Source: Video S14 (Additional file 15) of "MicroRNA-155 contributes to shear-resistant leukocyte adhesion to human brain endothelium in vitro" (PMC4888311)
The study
The authors raise or lower microRNA-155 in a human brain endothelial cell line (hCMEC/D3), with or without inflammatory cytokines, and measure firm adhesion of T cell (Jurkat) and monocyte (THP-1) lines under flow.

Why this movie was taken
It is a control condition. The hCMEC/D3 monolayer was transfected with a scrambled anti-miR and treated with TNFα and IFNγ (1 ng/ml each, 24 h). Jurkat cells labelled with the green dye CMFDA are drawn through the channel at 0.5 dyn/cm2 for 5 min, then flow is raised to 1.5 dyn/cm2 for 30 s. Single panel, FITC channel: green is the labelled Jurkat cells; the endothelium is unlabelled. Yellow arrowheads are overlaid; this caption does not explain them, but in Video S1 yellow arrows mark arrested Jurkat cells. 10x objective, field 640 × 480 µm, 40 images per min (phase contrast and FITC), recording 5.5 min; no printed clock. The caption for file 14 is identical, but the file order in the text supports this identification.

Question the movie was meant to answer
How do Jurkat cells behave on this control, cytokine-treated monolayer at low flow and after the flow is raised?

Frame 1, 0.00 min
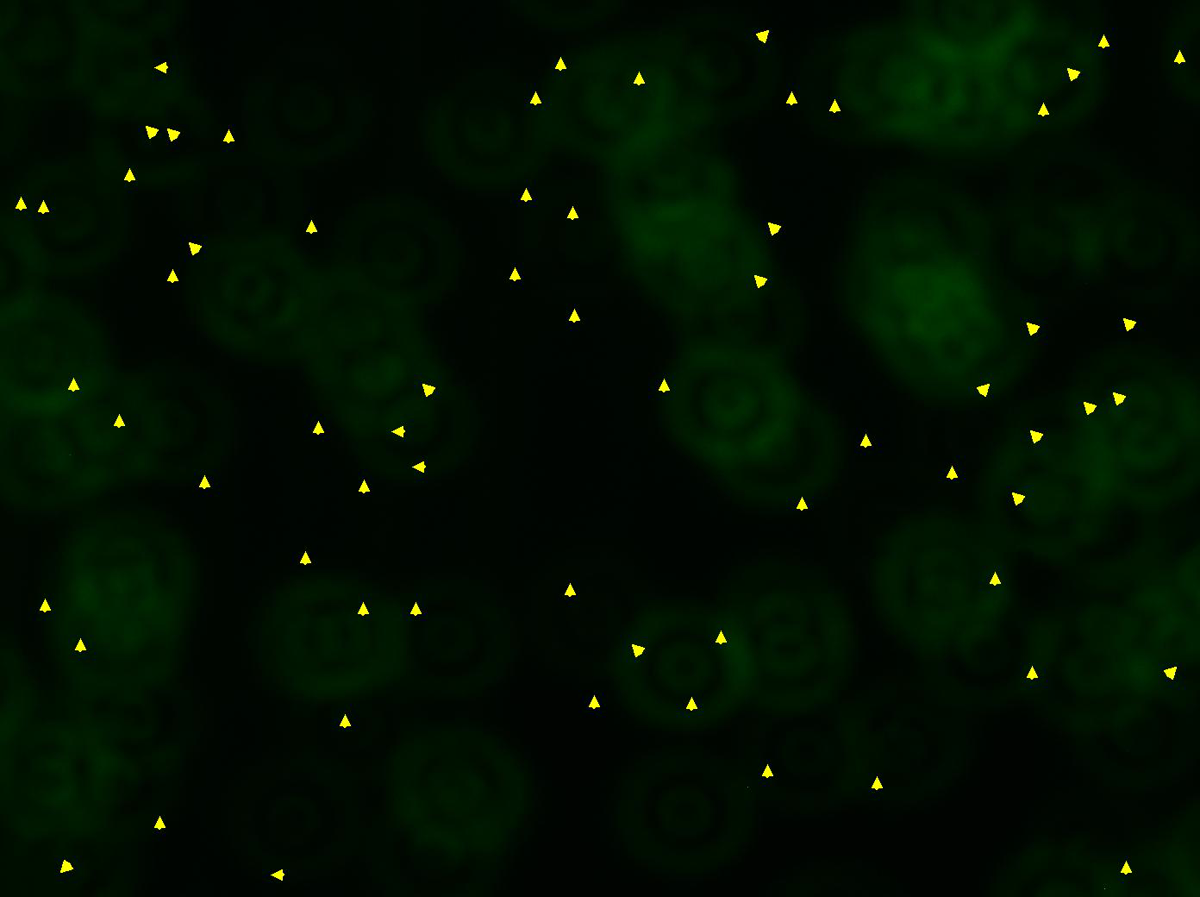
The system is a model of the inflamed brain microvessel wall: an unlabelled hCMEC/D3 endothelial monolayer, with CMFDA-loaded Jurkat T cells about to be drawn across it. In brain and other endothelia, TNFα and IFNγ raise VCAM-1 and ICAM-1, which bind the T-cell integrins VLA-4 and LFA-1. A passing T cell is slowed by brief bonds, and it arrests if enough integrin bonds form to balance the drag of flow. Cytokines also raise endothelial microRNA-155, and the scrambled anti-miR should leave that response intact, so this monolayer sets the reference level of adhesion. Flow at 0.5 dyn/cm2 gives T cells time to bind; the step to 1.5 dyn/cm2 then tests which bonds are firm.

No T cell can yet be seen held on the endothelium. The CMFDA signal comes only as dim, overlapping discs and rings some 60–70 µm wide, far larger than a Jurkat cell of roughly 10–12 µm, so these are cells well out of focus, probably suspended above the monolayer or caught before focus was set. The arrowheads already present mostly point to places without a sharp cell, so they probably mark where T cells will later arrest, not adhesion now.

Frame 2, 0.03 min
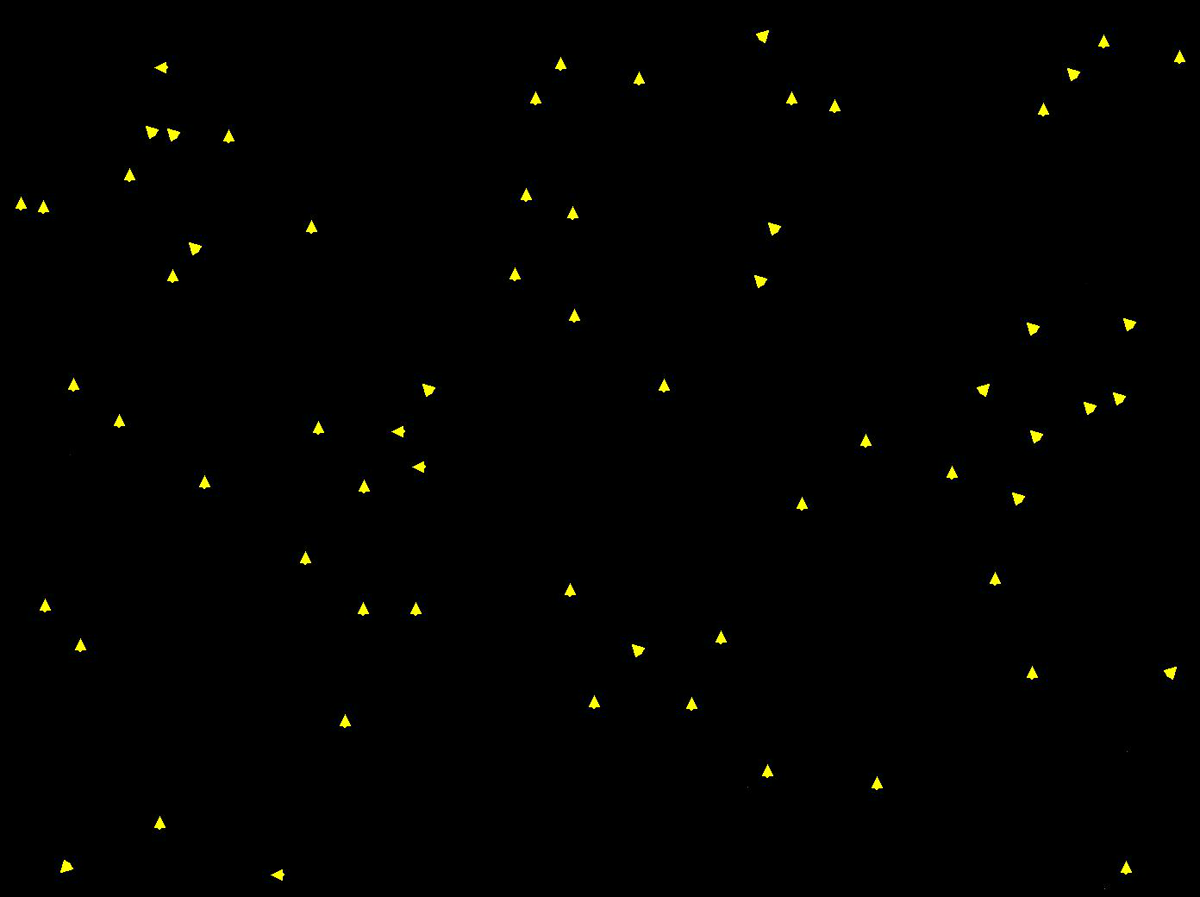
The monolayer still holds no detectable T cell: between the first two images the CMFDA signal from the blurred cells vanishes everywhere, and no sharp, cell-sized spot appears in its place. Flow is an unlikely cause. At 0.5 dyn/cm2, a Jurkat cell travelling freely just above the endothelium should move at a few hundred µm/s, so cells being carried off would be drawn out along the flow, yet the discs were round and unsmeared, and the whole population disappears at once with no stragglers or newcomers.

The first image was therefore probably taken before this run began, for example while cells stood still in the channel or focus was being set. Other recordings in this series also open with one image that does not match the dark ones after it. If so, the true start of the assay is this dark field, with no labelled cell yet delivered, and integrin bonding cannot be judged. The arrowheads stay fixed without any cells beside them, which fits the earlier guess that they mark later arrest sites.

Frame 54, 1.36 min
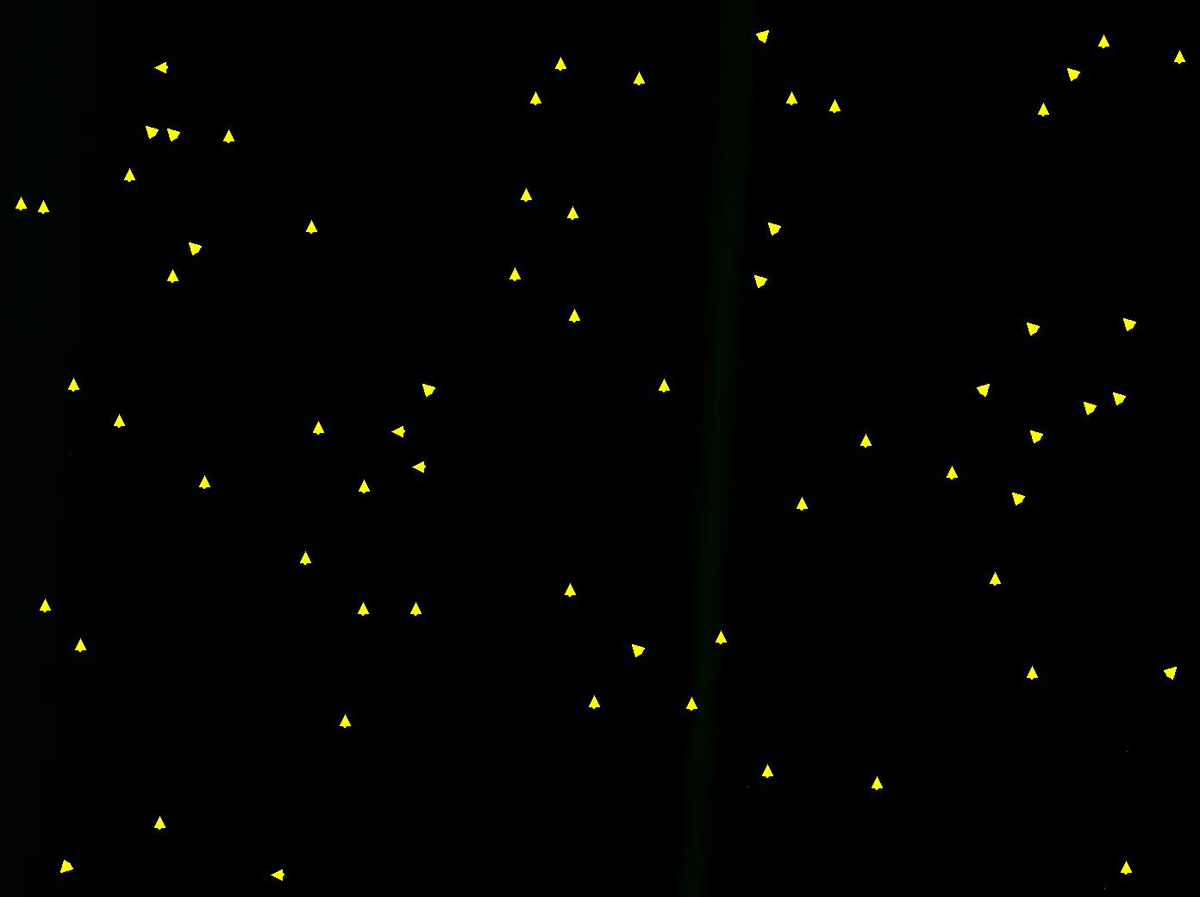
Labelled T cells now appear to be arriving in the flow but not yet binding. The field over the endothelium stayed dark and unchanging until 1.33 min, when the first very faint trace appeared, so the delay is probably the time the suspension needed to reach this part of the channel. Now a faint, straight CMFDA streak crosses the whole field, with fainter parallel traces to one side. This is probably a Jurkat cell smeared along the flow direction during one exposure. It would have travelled at least 480 µm in that time. With an image every 1.5 s, this means more than about 300 µm/s, as expected for a cell carried freely by the fluid. The streak is roughly 12–18 µm wide and much dimmer than a focused cell, so the cell probably passed above the monolayer, out of reach of VCAM-1 and ICAM-1.

No sharp, stationary cell sits at any arrowhead. Since fluorescence is evidently being captured, this is better evidence than before that no T cell has arrested.

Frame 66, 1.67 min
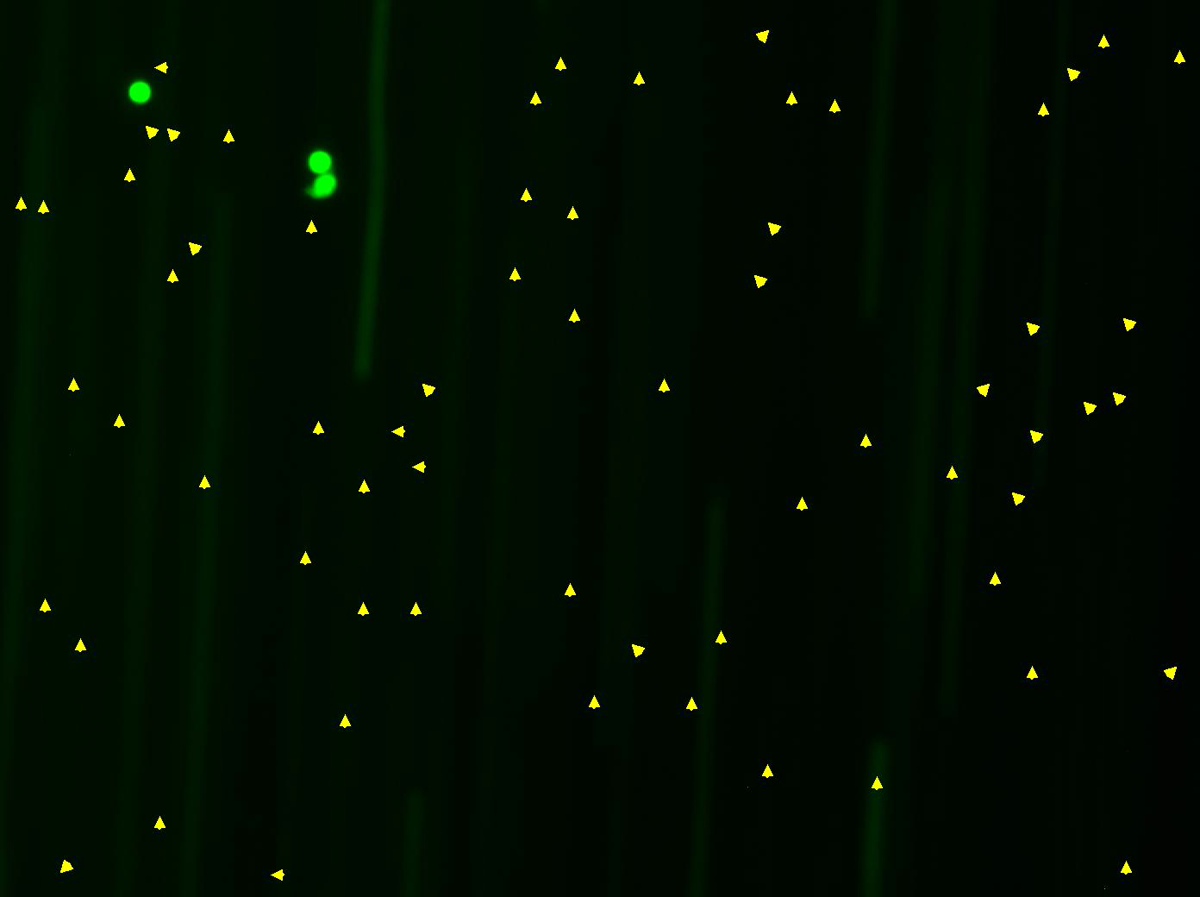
The first T cells have now been captured by the inflamed endothelium. Three sharp, round, CMFDA-bright Jurkat cells, about 13 µm across, one single and one touching pair, sit near arrowheads, supporting the guess that these mark arrest sites. Each capture began abruptly: at 1.57 min both the single cell and the future pair still trailed smears upstream, so they braked within one exposure. The single cell then crept about 9 µm downstream in 3 s and about 2 µm in the next 3 s; the pair moved only 1–2 µm in that last interval. This slowing fits tethering followed by strengthening bonds, probably VLA-4 on VCAM-1 and perhaps LFA-1 on ICAM-1. The pair may have arrived as a doublet, or one cell may have caught the other; the smear cannot tell.

Many more cells are passing unbound. Some leave streaks ending inside the field, about 220–230 µm long, slower than the earlier one and so probably nearer the monolayer, where capture is possible. Seconds of holding do not yet prove firm adhesion.

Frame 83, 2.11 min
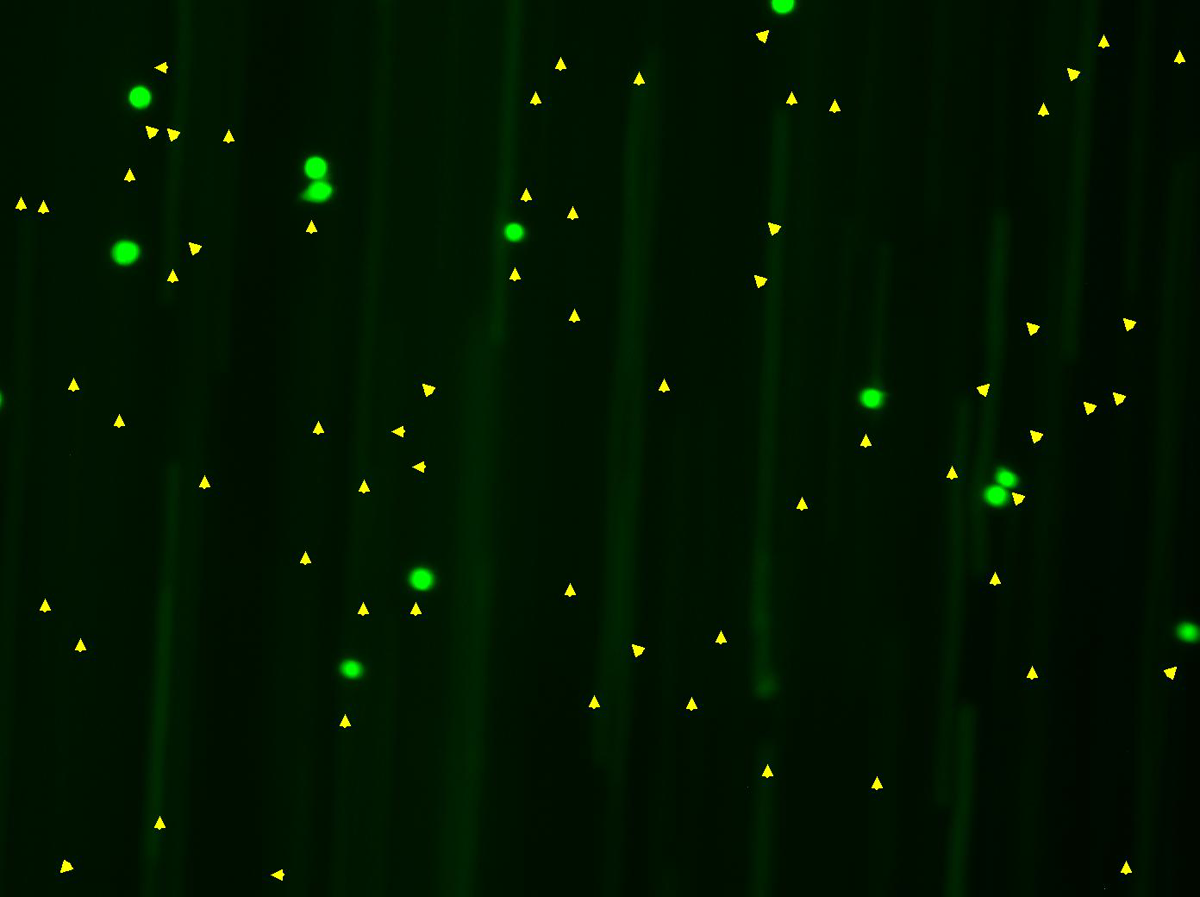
T-cell capture is now spreading across the inflamed endothelium: CMFDA-bright Jurkat cells held on it rise from 3 to about 13, counting three cut by the field edges, while others still stream past. The three earlier cells have stayed for another 26 s, drifting only about 3 µm, so their attachments withstand 0.5 dyn/cm2.

The newcomers are at different stages. One, downstream and to the side of the first pair, slid about 13 µm in its first 3 s, then only about 3 µm in the next 3 s. Another, cut by the side edge, slowed over successive images. These fit bonds accumulating, probably through VLA-4 and LFA-1. By contrast, one cell brushed past the first single cell and rolled on at 8–9 µm/s, far slower than free flow, then slowed to about 3 µm/s without stopping, which suggests rolling or repeated brief tethering without arrest. The newest single cell and pair braked within one or two images.

Most held cells lie just beyond an arrowhead's tip, supporting these as arrest markers.

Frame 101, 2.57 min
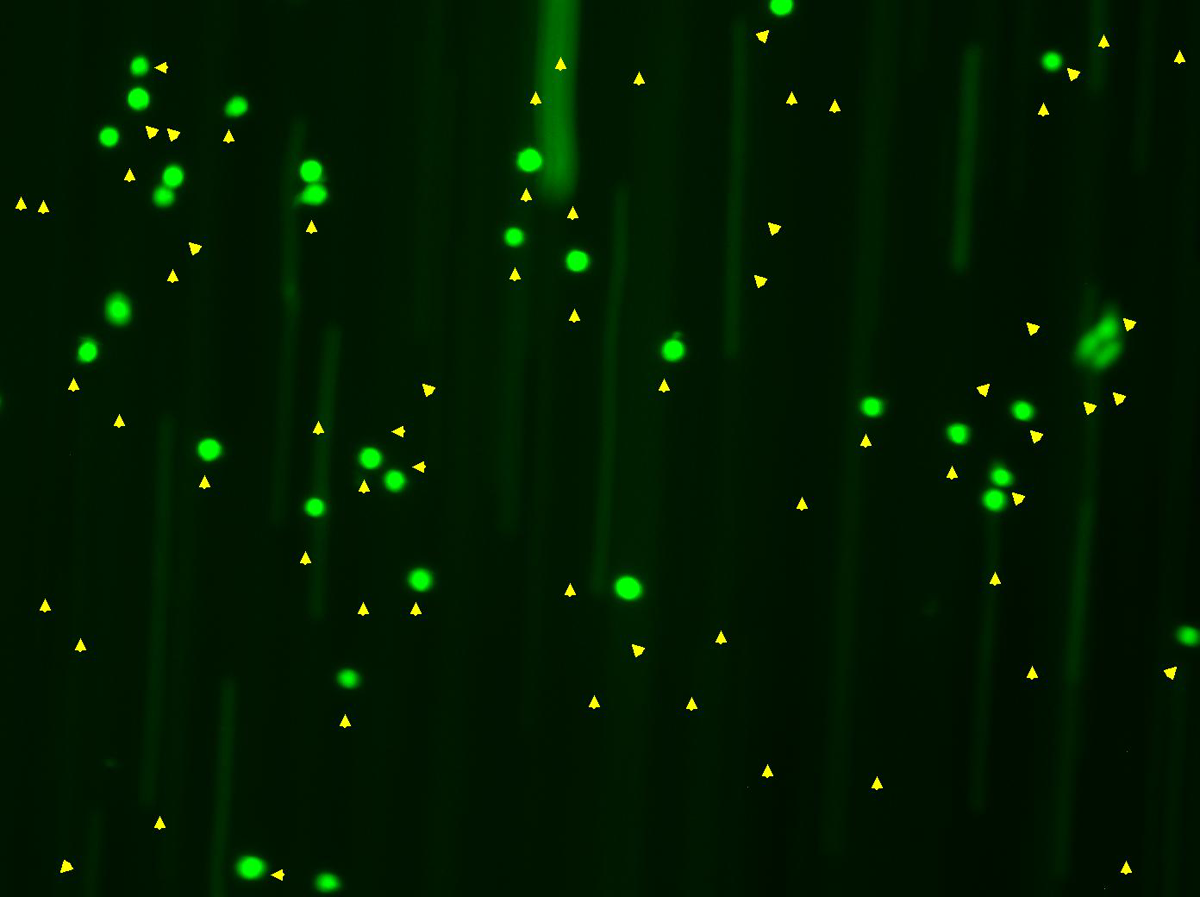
The inflamed endothelium is capturing T cells faster: held Jurkat cells rise from about 13 to 32, plus an unresolved cluster, in 28 s, compared with about 10 added in the previous 26 s. Six of them, and the cluster, appear within the last 5 s. VCAM-1 and ICAM-1 should hardly change in seconds after 24 h of cytokine. Delivery has increased: the bright streaks of cells passing near the wall are about 40% more frequent per image than in the previous interval. That explains only part of a near doubling of arrests. Several newcomers settle beside held cells, perhaps through local flow disturbance, T cell–T cell contact or patchy ligand.

All 13 earlier cells remain, most drifting 5 µm or less, so bonds are holding at 0.5 dyn/cm2. The earlier roller has slowed greatly: it crept about 31 µm in steps, roughly 1 µm/s. Not every contact lasts: two sharp cells seen at 2.34 min were gone from those spots 5 s later, either released or carried onward. The lobed, blurred cluster is probably an aggregate just braking, and cannot yet be counted as arrested.

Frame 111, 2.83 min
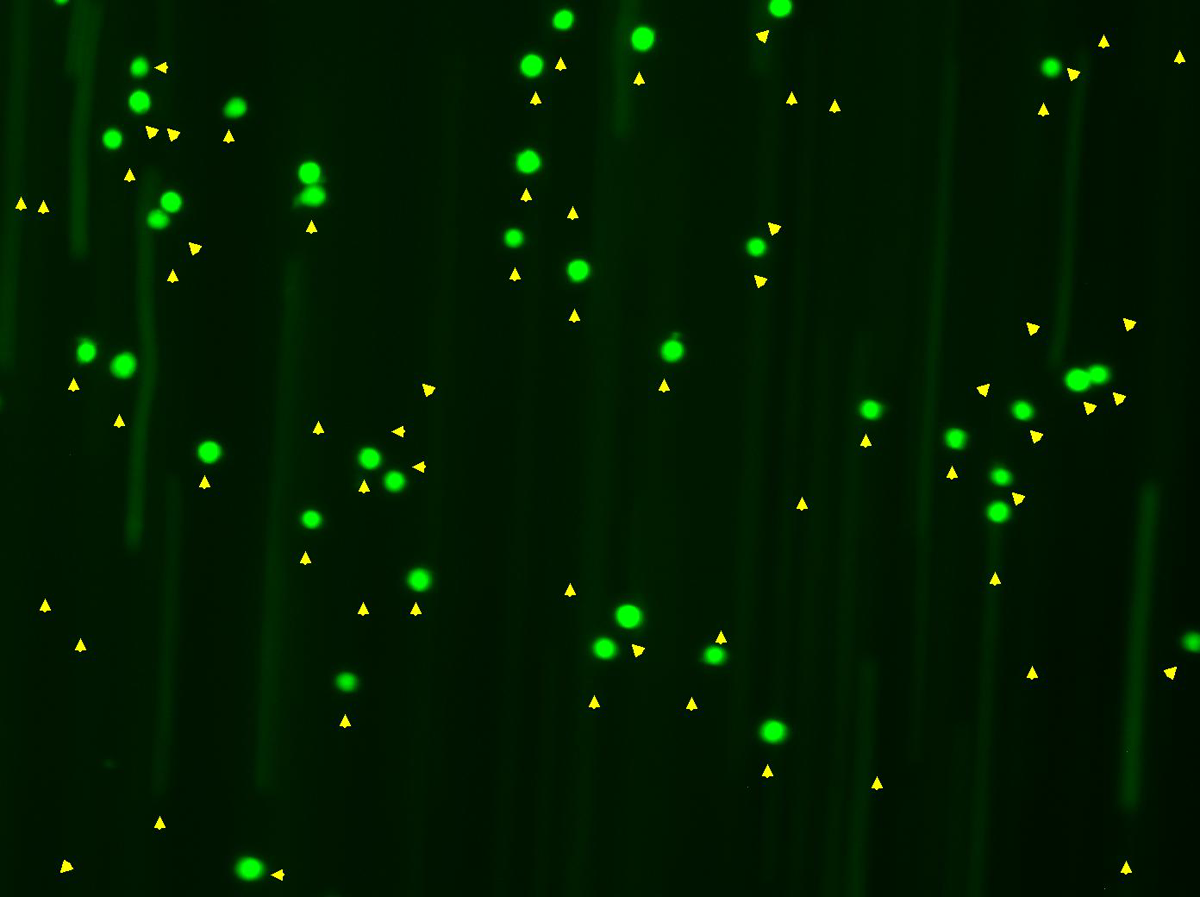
The inflamed endothelium keeps capturing T cells at about the same pace: held Jurkat cells rise from 32 to about 41 in 16 s, counting those at the field edges. The uncertain cluster braked within 3 s, moving about 20 µm, and proved to be a touching pair that then held. Two other newcomers changed from streaks or smears to nearly stationary cells within one or two images, so bonds can stop a cell in about a second.

Arrest then matures unevenly. Most established cells barely move, but the pair beside the first group creeps about 13 µm, mostly early, and a nearby cell advances about 30 µm in two bursts separated by a pause. Such stepping probably reflects rear bonds breaking before new VLA-4 or LFA-1 bonds take the load. The only lost cell crept out over the downstream edge, with no visible detachment. A beaded streak that vanished by the next image was probably a brief, failed tether.

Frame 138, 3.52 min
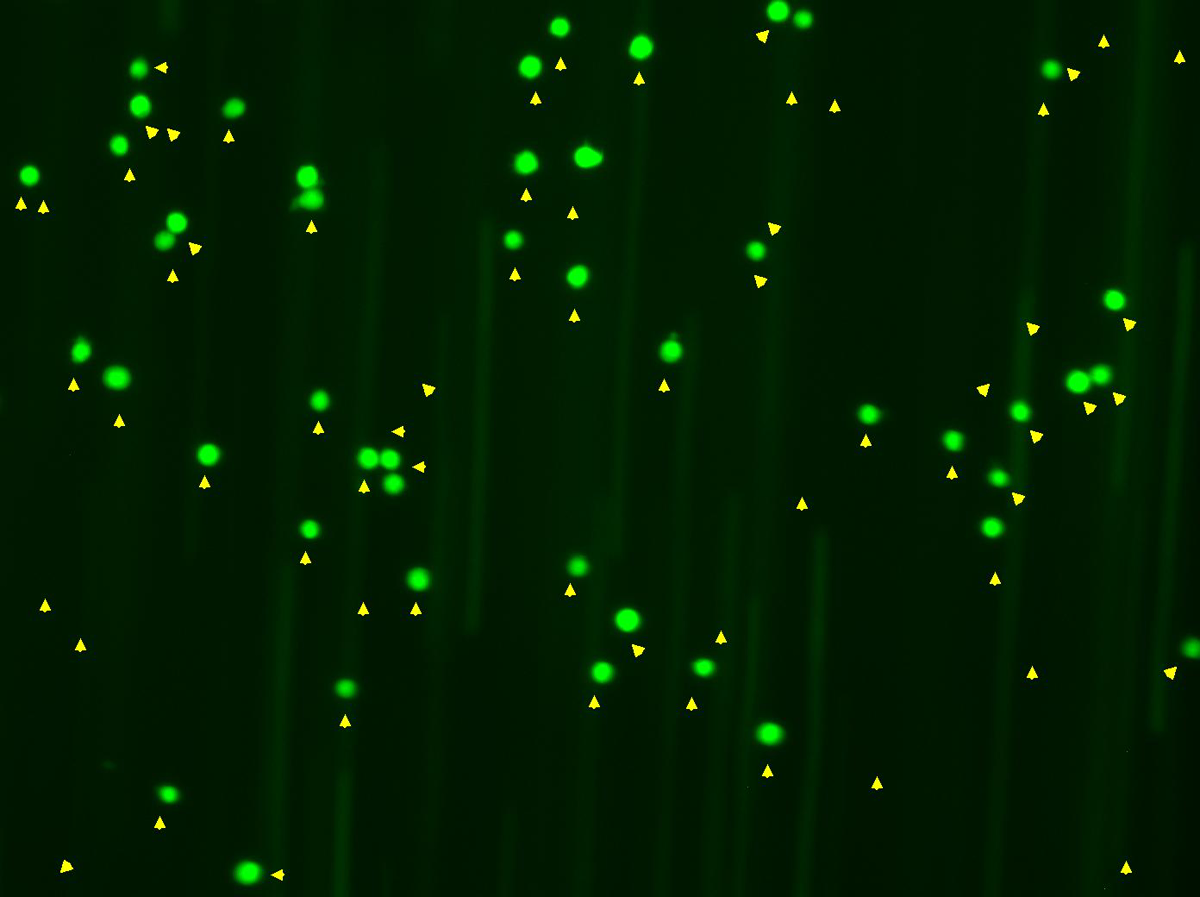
The inflamed endothelium is still capturing T cells, but more slowly: held Jurkat cells rise from about 40 to 47 in 41 s, with eight arrivals, compared with about nine in the previous 16 s. Supply does not explain the drop, because the bright streaks of cells passing near the wall remain as frequent per image as before. Most of the monolayer is unoccupied, so simple crowding is unlikely too. Perhaps the most adhesive cells arrived first, or the richest ligand patches are already taken; the movie does not separate these.

Attachments are meanwhile maturing. The creeping pair in the first group advances another 11–12 µm, mostly in the first 20 s, then nearly stops. Another cell jumps about 11 µm within 6 s and then holds, as expected if new integrin bonds take up the load. Every established cell stays; the one lost was only partly visible at the upstream edge, so its fate is unclear.

Two of the three latest arrivals lodge beside held cells, which is compatible with local flow disturbance or T cell–T cell contact aiding capture. One passing cell left a bright spot with a streak downstream, then was gone, probably a tether that failed.

